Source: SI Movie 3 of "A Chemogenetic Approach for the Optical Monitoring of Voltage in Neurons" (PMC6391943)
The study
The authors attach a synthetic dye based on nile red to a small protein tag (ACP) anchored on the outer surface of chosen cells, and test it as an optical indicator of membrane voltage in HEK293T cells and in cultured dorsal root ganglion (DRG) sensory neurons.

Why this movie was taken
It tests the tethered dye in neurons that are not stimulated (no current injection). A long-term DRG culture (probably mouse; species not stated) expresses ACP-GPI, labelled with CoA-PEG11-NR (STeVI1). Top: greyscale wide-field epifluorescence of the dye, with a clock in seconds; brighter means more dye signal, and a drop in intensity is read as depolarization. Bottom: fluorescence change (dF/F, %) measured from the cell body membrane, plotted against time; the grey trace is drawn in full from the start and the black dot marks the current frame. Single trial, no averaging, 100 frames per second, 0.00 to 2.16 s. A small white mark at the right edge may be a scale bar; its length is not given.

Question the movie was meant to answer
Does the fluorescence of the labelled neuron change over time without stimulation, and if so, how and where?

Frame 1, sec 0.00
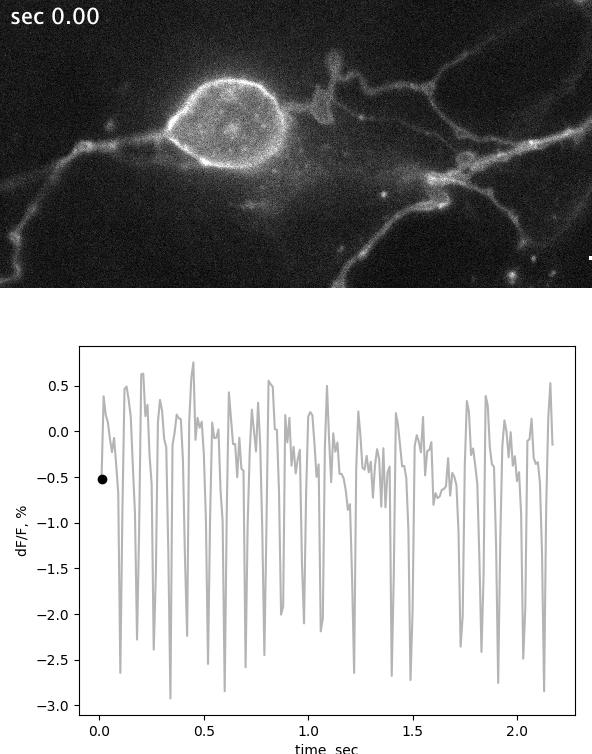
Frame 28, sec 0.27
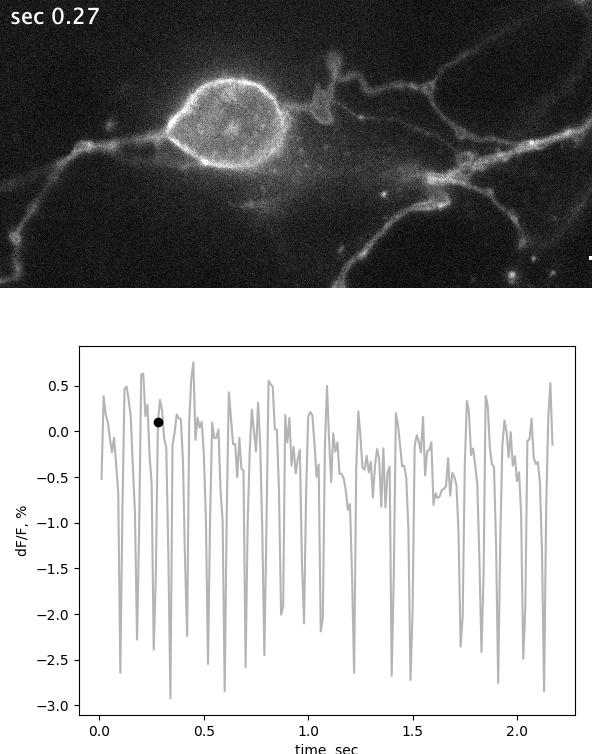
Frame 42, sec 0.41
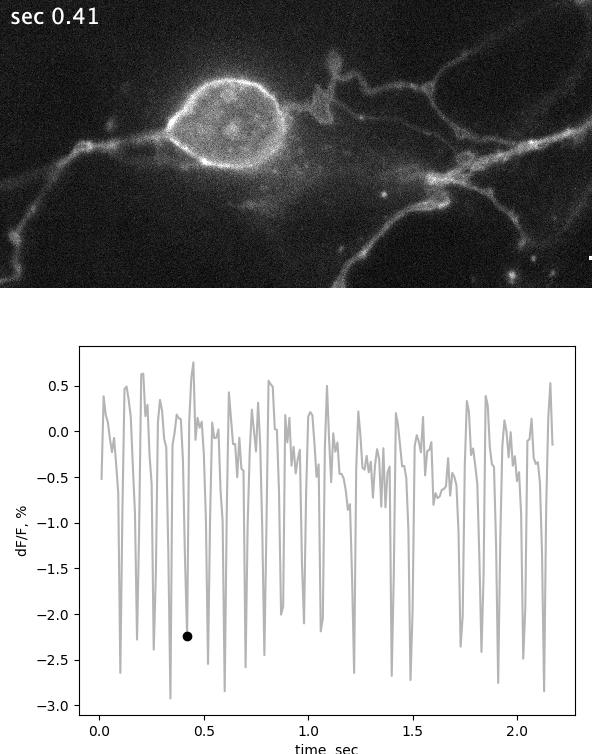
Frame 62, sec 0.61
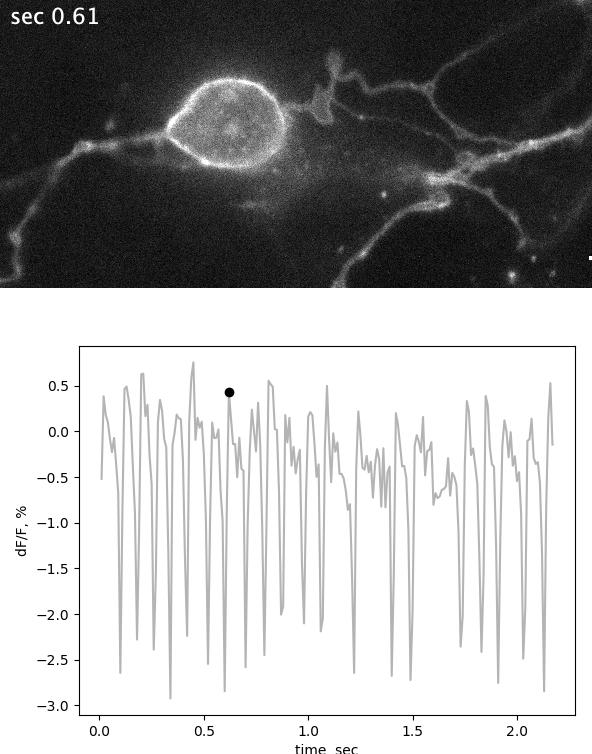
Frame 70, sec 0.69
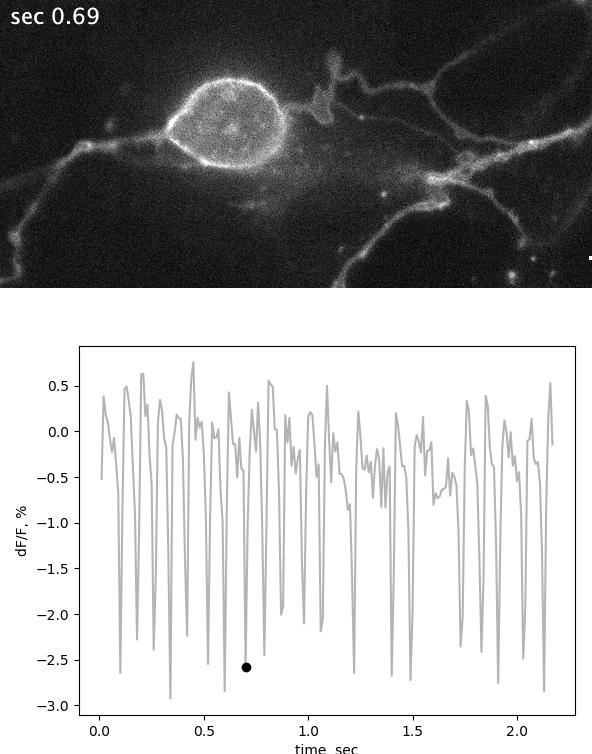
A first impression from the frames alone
Unstimulated DRG neuron fires a sustained train of twenty spike-like depolarizations in single-trial, unaveraged imaging. Seen: about twenty dips of 2.0-2.9% in the soma trace over 2.16 s, with the cell's processes dimming at the same spikes while neighbouring neurites stay flat and the cell shape is steady. Known: most DRG somata are quiet at rest, while injured or long-cultured ones can become spontaneously active. Inference: an intrinsic pacemaker is likely. The first sample looks like the tail of a spike already under way, so the train's onset was not recorded.

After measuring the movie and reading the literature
Unstimulated sensory neuron fires about ten spikes per second
One cultured sensory neuron given no stimulation fires twenty electrical impulses in about two seconds, seen as brief dimming of its dye-labelled membrane, and the source paper already shows this same cell with a matching electrode trace.

No test of mechanism exists for this cell: no channel or synaptic blocker, no unpatched recording, no second neuron. What can be said is that one cultured mouse sensory neuron, given no current, fired twenty times in 2.16 s, and that the paper already reports it.

The plotted soma trace holds twenty dips of 2.0-2.9%, about 9.4 per second, ten times the frame noise. The same train comes out of the image independently of the plot (r=0.956), and empty background does not follow it. A true membrane rim dips more than 1% in 20 of 20 spikes. The cell does not move at the spikes, and a few saturated rim pixels cannot create dips elsewhere.

The dimming outlines one neuron and its processes at both poles. The left process, right branch and right bundle respond in 20 of 20 spikes, while the lower axon and lower right neurite do so in 2 and 1 of 20. So the first reader's 'neighbours stay flat' holds for some neurites only: the right bundle dims by 2.4%, probably because this cell's branch joins it. Very small dips in background and other neurites may be scattered light.

The decisive test, simultaneous patch clamp, is in Figure 4: the same field, a pipette on the soma, and a voltage trace. Eighteen of the twenty dips were matched by hand to electrode spikes; their 17 intervals agree with r=0.987, and shifting by one or two spikes destroys the match. The text gives spontaneous spikes at about 10 Hz, -2.3% at the soma, also in axons. The dips are action potentials.

The pacemaker is inference. Fluorescence declines between spikes in 17 of 19 intervals even when the frames next to the spike are left out, and the electrode trace ramps too. But intervals vary (CV 0.40), and leak through the pipette would look the same. The cell was in whole-cell mode, which the movie does not show, and its spikes look small beside evoked ones in other cells. Whether it fired before patching is unknown. The dim first frame fits the tail of a spike, but it is a single frame.

Spontaneous firing in such cultures is known, as are synapses between cultured DRG neurons. These cells were 3-6 days in culture with NGF, and evoked excitability can fall over a week, so time in culture is not a secure cause. Real, correctly identified, already published.

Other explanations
1. Motion, focus, bleaching or lamp flicker: rejected, below 1%. No shift, control neurites dip in only 1-2 of 20 spikes, electrode intervals match.
2. Patch-induced firing (leak, EGTA dialysis, 22C): not excluded, about 35% as main cause. For: whole-cell mode; Vm spikes only roughly 55-60 mV by eye against about 100 mV evoked in Fig. 3 and SI Fig. 7. That could also be plot sampling; Fig. 4b gives no absolute voltage. Against: only the authors' label 'spontaneous'.
3. Culture-induced hyperexcitability (dissociation injury, NGF, 3-6 days): compatible with 2 and with pacemaking; about 60% as a contributor, untested. Against: evoked excitability falls from day 1 to 7 in another study.
4. Synaptic drive: cultured mouse DRG neurons can form glutamatergic contacts. Against: slow ramp, quasi-regular rhythm, silent neighbour axon. About 7%, untested.
5. Dye or light effect: the paper reports no toxicity and unchanged evoked spikes; not tested for this cell. About 5%.

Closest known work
Nearest: PMC6391943 (opened), the same cell and recording, with rate, amplitude, axonal signals, silent neighbour and electrode. Left over: a fuller spatial map (responding right bundle) and a measured ramp; neither is a new biological finding.
PMC7356605 (opened, passages): adult DRG cultures on electrode arrays fire spontaneously, raised by IL-6+NGF and reduced by Nav1.7/Nav1.8 blockers. Differs: extracellular, population level, active means 1 spike/min or more, sodium channels stained at DIV 13-15.
PMC7928449 (opened, passages): spontaneous calcium activity and glutamatergic coupling in mouse DRG cultures. Differs: calcium imaging, no added growth factors.
PMC12053156 (opened, passages): evoked excitability falls from day 1 to 7; one protocol step selects 'non-spontaneously firing' cells, implying that others fire.
PMC3081829 (not opened, abstract opening only): persistent sodium current, spontaneous activity and oscillations in injured DRG neurons.

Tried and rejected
Skipped-cycle oscillation: the three long intervals are 1.77, 1.99 and 2.65 times the mean short one, not clean multiples; only a slow shoulder near frames 160-170. Conduction delay: not attempted; 10 ms frames are too slow for this field. Spike order shifted by 1-2 spikes between Vm and movie: rejected. Absolute timing of Fig. 4b not used: early optical spikes sit to the right of the Vm spikes, which reads as an offset between plots. Corrected on review: my first 'rim' mask covered most of the soma, and its 'no saturated pixels' result was built in by its upper limit; a true rim and a saturation count were then run.

